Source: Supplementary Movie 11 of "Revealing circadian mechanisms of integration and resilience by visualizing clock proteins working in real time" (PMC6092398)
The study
The authors use HS-AFM to watch single molecules of purified clock proteins KaiA and KaiC from Synechococcus elongatus in solution. KaiC forms hexamers with two stacked rings, CI and CII, hydrolyses ATP, and is phosphorylated at S431 and T432 in the CII ring.

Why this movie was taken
It is one of a set filming KaiC alone, without KaiA, in 2 mM ATP. The protein here is KaiC-DE, a mutant that mimics KaiC phosphorylated at both sites (pS/pT). 'KaiCI' in the label means that the hexamer is viewed from its CI (N-terminal) end; in this study that orientation is obtained on bare mica. There is no fluorescent marker: the image is surface topography, with brighter orange-yellow meaning higher and dark meaning the lower support. Single panel, 1 frame per second; the printed clock runs from 0 s to about 203 s. Scale bar 3 nm.

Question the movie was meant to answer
What does the CI face of this KaiC mutant look like with ATP present, and does its shape or subunit arrangement change over time or not?

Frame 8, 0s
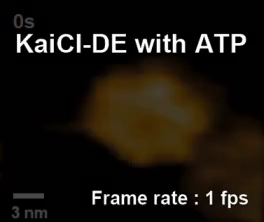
A single KaiC-DE hexamer sits on the mica with its CI ring facing the probe. KaiC is the core of the cyanobacterial clock: six subunits, each a CI and a CII domain joined in tandem, stack into two rings with ATP held at the subunit interfaces. Known biochemistry assigns the slow ATPase that helps set the clock's pace mainly to CI, which is also where KaiB docks, while CII carries out autokinase and autophosphatase reactions at S431 and T432, with KaiA promoting phosphorylation through the CII tails. The DE substitutions fix CII in a mimic of the doubly phosphorylated state, so this molecule cannot cycle at those sites. With ATP present and KaiA absent, the experiment asks whether that state makes the CI face rearrange or leaves it stable.

At the start the hexamer appears assembled: it is a compact particle roughly 12 nm by 9 nm, with a shallow central depression that probably marks the pore, enclosed by a raised rim. The rim is uneven, higher along one side, which could mean subunits at different heights, a tilted hexamer or tip effects; six separate subunits are not resolved, partly because the opening frame is dim. Lower material beside it may be another protein, but its identity is unclear.

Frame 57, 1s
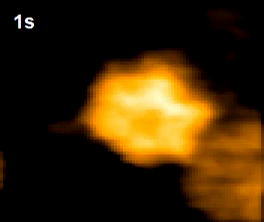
The KaiC-DE hexamer stays assembled and anchored on the mica, and its CI face keeps the same basic form: a closed rim around a central depression, in nearly the same outline and position. The apparent gain in brightness is the movie's fade-in, not a rise in protein height. The high side of the rim does differ, with a separate peak and arm now reading as one continuous ridge beside the pore. This may be small thermal motion of CI domains or a change in how the probe contacted them; one frame cannot show a subunit rearrangement.

Catalysis is an unlikely cause. Wild-type KaiC is known to hydrolyse only about 10–15 ATP per subunit per day, so a hexamer turns over one ATP roughly every 15–25 minutes. Six subunits are still not cleanly separated at full brightness, so the dim opening was not the main limit.

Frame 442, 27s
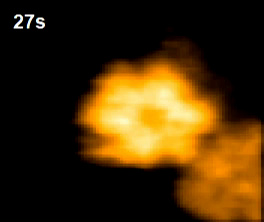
The KaiC-DE hexamer keeps its ring architecture through these 26 seconds. The CI face remains a closed rim around a central pore, without a gap, a lost subunit or a lasting shift toward another shape. Five or six lobes can be made out in most scans, including those around 8, 11 and 20 s, and at 27 s they surround a sharper pore, consistent with six CI domains. The weak separation at 1 s therefore probably reflects imaging conditions rather than a different arrangement. The half of the ring farther from the neighbour is the higher in about three-quarters of the scans, strongly at 1–3 s and more mildly afterwards, with brief returns to level. That fits a slight tilt of the hexamer or a slope in the height image, with small thermal movements on top, better than ordered subunit switching. At the known turnover rate, the whole hexamer would most likely hydrolyse no ATP in this time.

Low material flickers at the hexamer's edge, projecting from one flank, vanishing, then reappearing there, most clearly at 9–11 s. It could be loosely adsorbed protein or flexible CII tails emerging from underneath; topography cannot distinguish them.

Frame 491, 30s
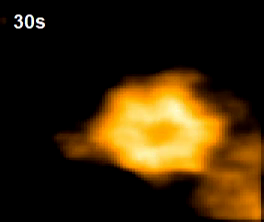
The KaiC-DE hexamer holds its six-part CI ring through these three seconds. About six lobes can again be made out around an open pore at 30 s, so the arrangement seen at 27 s was not a chance frame. One lobe in the half farther from the neighbouring protein stays among the highest, while others rise and fade, and by 30 s the two halves stand at nearly the same level. The mild tilt-like bias toward the far half is therefore weakening. The pore looks broader than at 27 s, but its shape varies from scan to scan, so this is not evidence of ring opening.

The hexamer jumps by about 1.5 nm between 29 and 30 s, and the neighbouring material appears displaced too, which fits a sample or scanner step better than the hexamer diffusing. A low arm about 3 nm long extends from the flank where material projected at 27 s, after shrinking in between. Its return there slightly favours something tethered, possibly a CII tail, over loose protein.

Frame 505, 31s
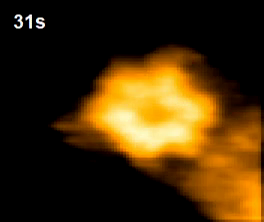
The KaiC-DE hexamer rocks or is probed slightly differently over this second, but its CI ring does not rearrange. The rim stays closed around the pore, with its lobes in the same order. The highest ground moves to a run of adjacent lobes between the arm-bearing flank and the side facing the neighbouring protein, while the lobe across the pore that led at 30 s drops. Neighbouring domains rising together as the opposite side falls fits a small tilt of the whole hexamer better than one CI domain changing shape, although a change in probe force or levelling during the scan could look similar. The far-half bias of the first half-minute is thus reversible, not a permanently raised domain.

The hexamer steps back close to where it sat at 29 s, so the displacement at 30 s lasted one scan and was neither steady drift nor diffusion. The low arm persists on the same flank but frays into two thin streaks, as expected for something mobile yet tethered, possibly a CII tail. Low material now fills part of the gap to the neighbour; one frame cannot establish binding.

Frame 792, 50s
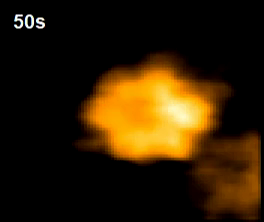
The KaiC-DE hexamer keeps its closed CI ring for another 19 seconds, while its high side swings round. From about 37 to 49 s the half nearest the neighbouring protein is usually the higher and the opposite half sinks. At 50 s the lead passes to the domain just beside the neighbour-facing one. Six lobes are clear at 37 s, so the shallower, less distinct pore at 50 s is more likely poorer resolution or tilt than pore closure. At 44 s, however, peaks stand on opposite sides of the pore. Rigid tilting cannot account for that alone; small independent domain motions or variable probe contact probably contribute.

The low arm swells for one scan at 33 s into a broad, looped projection, shrinks at once, reappears as a thin spike at 47 s, then shows as a short streak. Similar low material comes and goes on another flank, fitting several flexible CII tails, although loose protein remains possible. At 50 s the neighbour becomes lower and its broad contact with the hexamer narrows, and the ring itself reads lower in the same scan. A shared drop points to probe contact or height levelling rather than the neighbour leaving, so it says nothing about binding.

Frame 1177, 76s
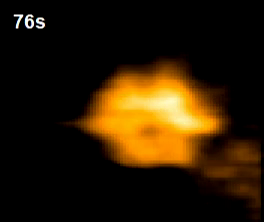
The KaiC-DE hexamer keeps its closed CI ring for another 26 seconds, with one arc standing higher almost throughout. Two adjacent CI domains, the one beside the neighbour-facing domain and the next one away from it, trade the lead from 50 s onward; by 76 s they join a raised arc while the domains across the pore sit lower. A bias this long is a sustained tilt of the hexamer or a sustained slope in the height image, with thermal rocking or small domain motions on top. The pore's return as a compact pit at 76 s supports reading the shallow pore at 50 s as poor resolution, not closure.

The neighbour stays low and patchy through most of this stretch and all but vanishes at 58 s, when the hexamer also reads its lowest. Over the whole interval the ring reads lower than before 50 s, except around 68–69 s, when both recover briefly. The two proteins falling and rising together favours a change in probe contact or levelling over loosely held protein leaving and returning. The thin spike on the opposite flank at 76 s could be a CII tail or a scan-line streak.

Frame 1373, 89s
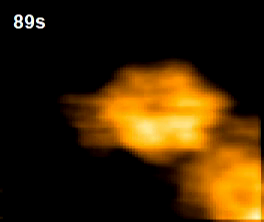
The KaiC-DE hexamer switches which side stands higher, while its CI ring stays closed. The arc that leads at 76 s holds until 80 s. In the very next scan two adjacent domains on the other side of the pore, one of them facing the neighbour, have taken over, and they remain highest from 81 through 89 s as the former arc sinks. A flip within one second, then held for nine scans, could mean that the whole hexamer rocked from one resting contact on the mica to another. But the neighbour more than doubles in apparent height in the same scan, so a change in probe contact or image levelling is at least as likely; linked CI domain movements remain possible. About six lobes are visible around the pore at 86 s, so the subunit order seems unchanged.

At 83 s a bulky projection about 3 nm long stands at the far flank for a single scan; low material there later spreads into a streaky fan, consistent with mobile CII tails or weakly held protein. At 89 s the neighbour stands nearly as high as the rim, with a shallow central pit, while the hexamer reads low. It may be a second KaiC hexamer rather than loose protein, but one partial view cannot settle that.

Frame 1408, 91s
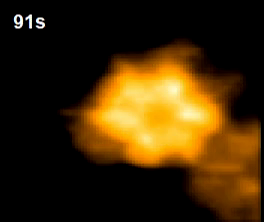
The KaiC-DE hexamer settles into a more level position and shows its clearest six-part CI face so far. At 89 s two adjacent domains dominate. At 90 s they still stand high, but the opposite side has risen, and by 91 s two domains on the far side of the pore lead, with only modest differences among the six. The pair's raised position therefore lasted about ten seconds and was reversible, as rocking on the mica or a change in levelling would be. Because the whole ring also reads higher and less streaky than at 89 s, better probe tracking probably contributed. The open central pore and unbroken rim argue against subunit rearrangement.

Low projections fringe several flanks: one arm is prominent at 90 s and thins by 91 s, while others appear across the ring. Mobile CII tails remain plausible. The neighbour is still fairly high at 90 s and drops low and patchy by 91 s, and its pit is no longer clear, so a second KaiC remains possible but unproven.

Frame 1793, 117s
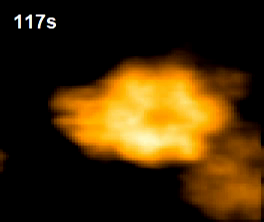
The KaiC-DE hexamer leans again toward the side that led at 81–90 s, while its CI ring remains closed. The face is nearly level from 91 to 94 s, the far half jumps high in the single scan at 95 s, and at 96 s the lead flips back to the two adjacent domains that dominated at 81–90 s, one of them facing the neighbour. From about 104 s the domain next to the neighbour-facing one is usually the high point, through 117 s. The same side returning after an interruption, and now lasting about 20 seconds, suggests a preferred resting contact on the mica, although an image slope cannot be excluded. The pore changes shape but stays open, and the six-part order seems unchanged.

At the flank away from the neighbour, thin, changeable material gives way at 117 s to a broad, forked projection, taller than earlier fringes. Its bulk, about 18 square nanometres in outline, tempers the CII-tail reading: a single tail is too slender, so bunched tails or a loosely held protein is more likely. The horizontal prongs suggest that it moved during the scan. The ring shows no matching rearrangement, and the neighbour remains low and patchy.

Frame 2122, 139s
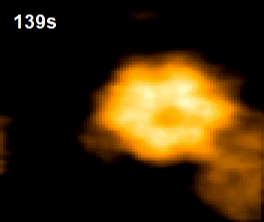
The KaiC-DE hexamer keeps the same closed, six-part CI ring while the bulky projection at its flank flickers and then fades. The projection is broad at 117–118 s, nearly gone at 119 s, bulky again at 120–121 s, almost absent at 123 s and back as two arms at 124 s. After that only spikes and small patches recur, with a low patch left at 139 s. Collapsing and returning from one scan to the next at the same place fits something mobile held at that flank, either bunched CII tails or a weakly bound protein swept by the probe; it is not a single departure. Either way, it seems peripheral to the ring's stability.

The side that leads at 117 s stays the higher until about 125 s. From then on the highest domain changes from scan to scan, with a domain across the pore often matching the former leader, which rigid tilt alone cannot explain. By 139 s the side away from the neighbour leads modestly on a more level face. That looks like another reversible fluctuation around one arrangement. The neighbour remains low and touching, with no matching change in the ring.

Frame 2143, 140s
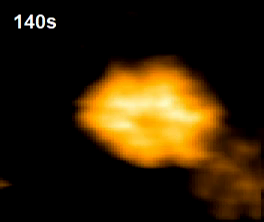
The KaiC-DE hexamer tilts slightly or is tracked less cleanly over this second, but its CI ring stays closed and its subunit order does not change. The domains on the side away from the neighbour remain highest and merge into a ridge, while the two facing it sink. The pore reads as a shallower slit. Horizontal smearing of the rim suggests that probe tracking contributes, so I would not call this pore closure.

The whole ring shifts sideways by nearly 2 nm with its lobes moving together, and this brings it back to where it sat at 138 s. It was out of place only in the 139 s scan, so a brief sample or scanner step explains the shift better than steady drift or the hexamer diffusing. The neighbour's near edge barely follows, but that protein is too low and patchy to show real separation. Their contact narrows to a thin bridge without a distinct response from the ring, again favouring incidental contact. The low patch at the opposite flank is gone, consistent with mobile tails or weakly held protein.

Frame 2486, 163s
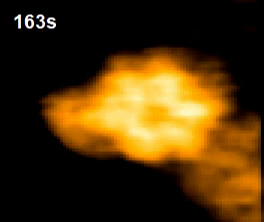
The KaiC-DE hexamer keeps its closed six-part CI ring for another 23 seconds, while mobile material gathers again at the flank away from the neighbour. The pore is open and round by 144 s, which supports reading the slit at 140 s as poor tracking. The highest domain changes from scan to scan, with no side staying strongly raised, as expected for fluctuations around one arrangement.

At that flank, streaks at 144 s become a thin spike at 148 s, a low patch at 152 s and a spike again at 155 s, a brighter arm at 157 s, then nearly vanish by 159 s. Material then builds up over the next scans, and by 163 s a bulky projection about 3 nm long stands there, nearly as high as the outer rim. Recurrence at one flank suggests a tether or sticky site, but this bulk makes a loosely held protein at least as likely as CII tails, especially since low material also appears farther out on this side. The neighbour's contact broadens by 163 s without a matching change in subunit order.

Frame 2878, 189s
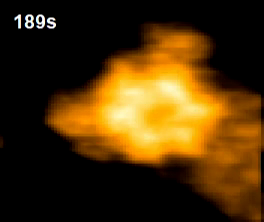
The KaiC-DE hexamer keeps its closed CI ring for another 26 seconds while more mobile material gathers at its edge. Six lobes surround an open pore in the same order, and the highest domain moves among positions around the ring without any side staying raised. At 177 s the ring reads low for one scan while the neighbour's far edge stands high, much as at 89 s; the ring is back to its usual height within two seconds, so a brief change in probe contact or levelling is the likeliest cause. At this stage, too, the doubly phosphorylated mimic shows fluctuation around one arrangement rather than a switch.

The projection away from the neighbour no longer vanishes between appearances: it is a ridge at 167 s, a bulky lobe at 172 s, a spike with low material beside it at 180 s and a rounded lobe by 185 s. This persistence and bulk favour a loosely held protein moving at a sticky site, though bunched CII tails remain possible.

Faint, patchy material appears off another flank at 180 s and is almost gone by 185 s. Between 188 and 189 s a compact knob appears against that side within a single scan. So abrupt an arrival fits protein landing there from solution or the mica, although tails bunching together could look similar. The neighbour's contact also broadens, yet the ring shows no matching response, suggesting incidental crowding.

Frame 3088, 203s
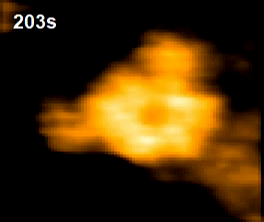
The KaiC-DE hexamer ends the movie as it began, a closed CI ring of about six domains in unchanged order around an open pore. At 194 s the half nearest the new knob reads low above a sharp scan-line step, but the full ring is back by 196 s, so a brief probe-tracking lapse is likelier than subunits collapsing. The domain across the pore from the knob is among the highest in most scans from 191 s, while others vary, probably another mild, temporary bias.

The knob stays at its flank for these 14 seconds, fraying at 201–202 s and regathering by 203 s, so it is probably tethered or weakly held, as bunched CII tails or bound protein would be. The older projection at the flank away from the neighbour shrinks at 198–200 s and swells again by 203 s, showing that neither is a fixed part of the ring.

Over 203 s, the doubly phosphorylated mimic shows no lasting CI rearrangement. A fluorescently probed version of this mimic hydrolyses only about 12 ATP per subunit per day [PMC5995851], so this hexamer would probably hydrolyse none in that time. Hydrolysis-linked changes remain largely untested, and CII is hidden underneath.

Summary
KaiC is the central ATPase of the cyanobacterial clock. Its six subunits form stacked CI and CII rings, with ATP bound between subunits. Other work shows that CI's slow ATPase helps set clock pace and that CI binds KaiB, while CII cycles through phosphorylation. The DE mutations hold CII in a mimic of the doubly phosphorylated state.

Over 203 s, this hexamer kept a closed CI rim around a central pore, with five or six domains resolved in most scans and their positions around the ring steady to within about 5–10°. Its highest side changed reversibly. The half farther from the neighbour led mildly for most of the first 30 s and the near half from about 37 to 49 s. An arc beside the neighbour-facing domain then led from 50 to 80 s. At 81 s the lead flipped within one scan to two domains on the other side, which held it to 90 s; after a nearly level spell, the same side led again from 96 to about 125 s. Later biases were weaker. Rocking on mica, small domain motions and variable probe contact or image levelling probably all contribute. The pore read shallow at 50 s and slit-like at 140 s, but reopened. Mobile material flickered at one flank and stayed there from about 162 s, and a knob joined another flank abruptly at 189 s, without any visible lasting response in the ring.

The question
With ATP, the CI face of KaiC-DE is a closed, roughly six-lobed ring around a pore. Domain heights and apparent pore shape fluctuate, but this hexamer shows no lasting rearrangement or rotation. The movie answers this fairly clearly at this resolution for one molecule, and only partly for the mutant in general. The best evidence is the recurring ring at 31, 91 and 203 s; 58, 89, 140 and 177 s show its largest temporary departures.

Brief, subtle motions cannot be separated from tilt or tracking. In solution, other work finds CI-ring changes linked to ATP hydrolysis and phosphorylation that leave the hexameric framework intact [PMC5995851]; such changes could be too small or too slow to see here. Identical subunits cannot be told apart, so subunit exchange is untested. At published rates, probably no ATP was hydrolysed, and CII was hidden.

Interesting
1. The hexamer held tilt-like height biases for about 10–30 s. It may have several resting contacts on mica, or its CI domains may move cooperatively. However, the neighbour dropped at 50 s and rose at 81 s in the very scans where the bias began and ended, so probe contact or levelling may explain much of it. A companion movie of partly phosphorylated wild-type KaiC also shows high sides lasting tens of seconds, so the bias is probably not special to this mimic. I have good confidence in the bias and low confidence in its cause. Varying probe force, scan direction and surface, and comparing ADP or non-hydrolysable ATP, would help.

2. Projections kept returning to one flank, from a thin arm at 30–31 s to bulkier forms at 33, 83, 117–124 s and from 162 s on. Bunched CII tails or a weakly bound protein could produce them. The recurrence is clear but the identity is uncertain. Tail-deleted KaiC-DE, tagged tails and lower protein concentrations could distinguish these.

3. The neighbour stood nearly rim-high with a central pit at 89 s, so it may be a second hexamer in incidental contact. My confidence is low, because it was cropped and usually patchy, and the hexamer read low in that scan. A wider field would identify it, and many pairs, with crosslinking in solution, would test for real association.

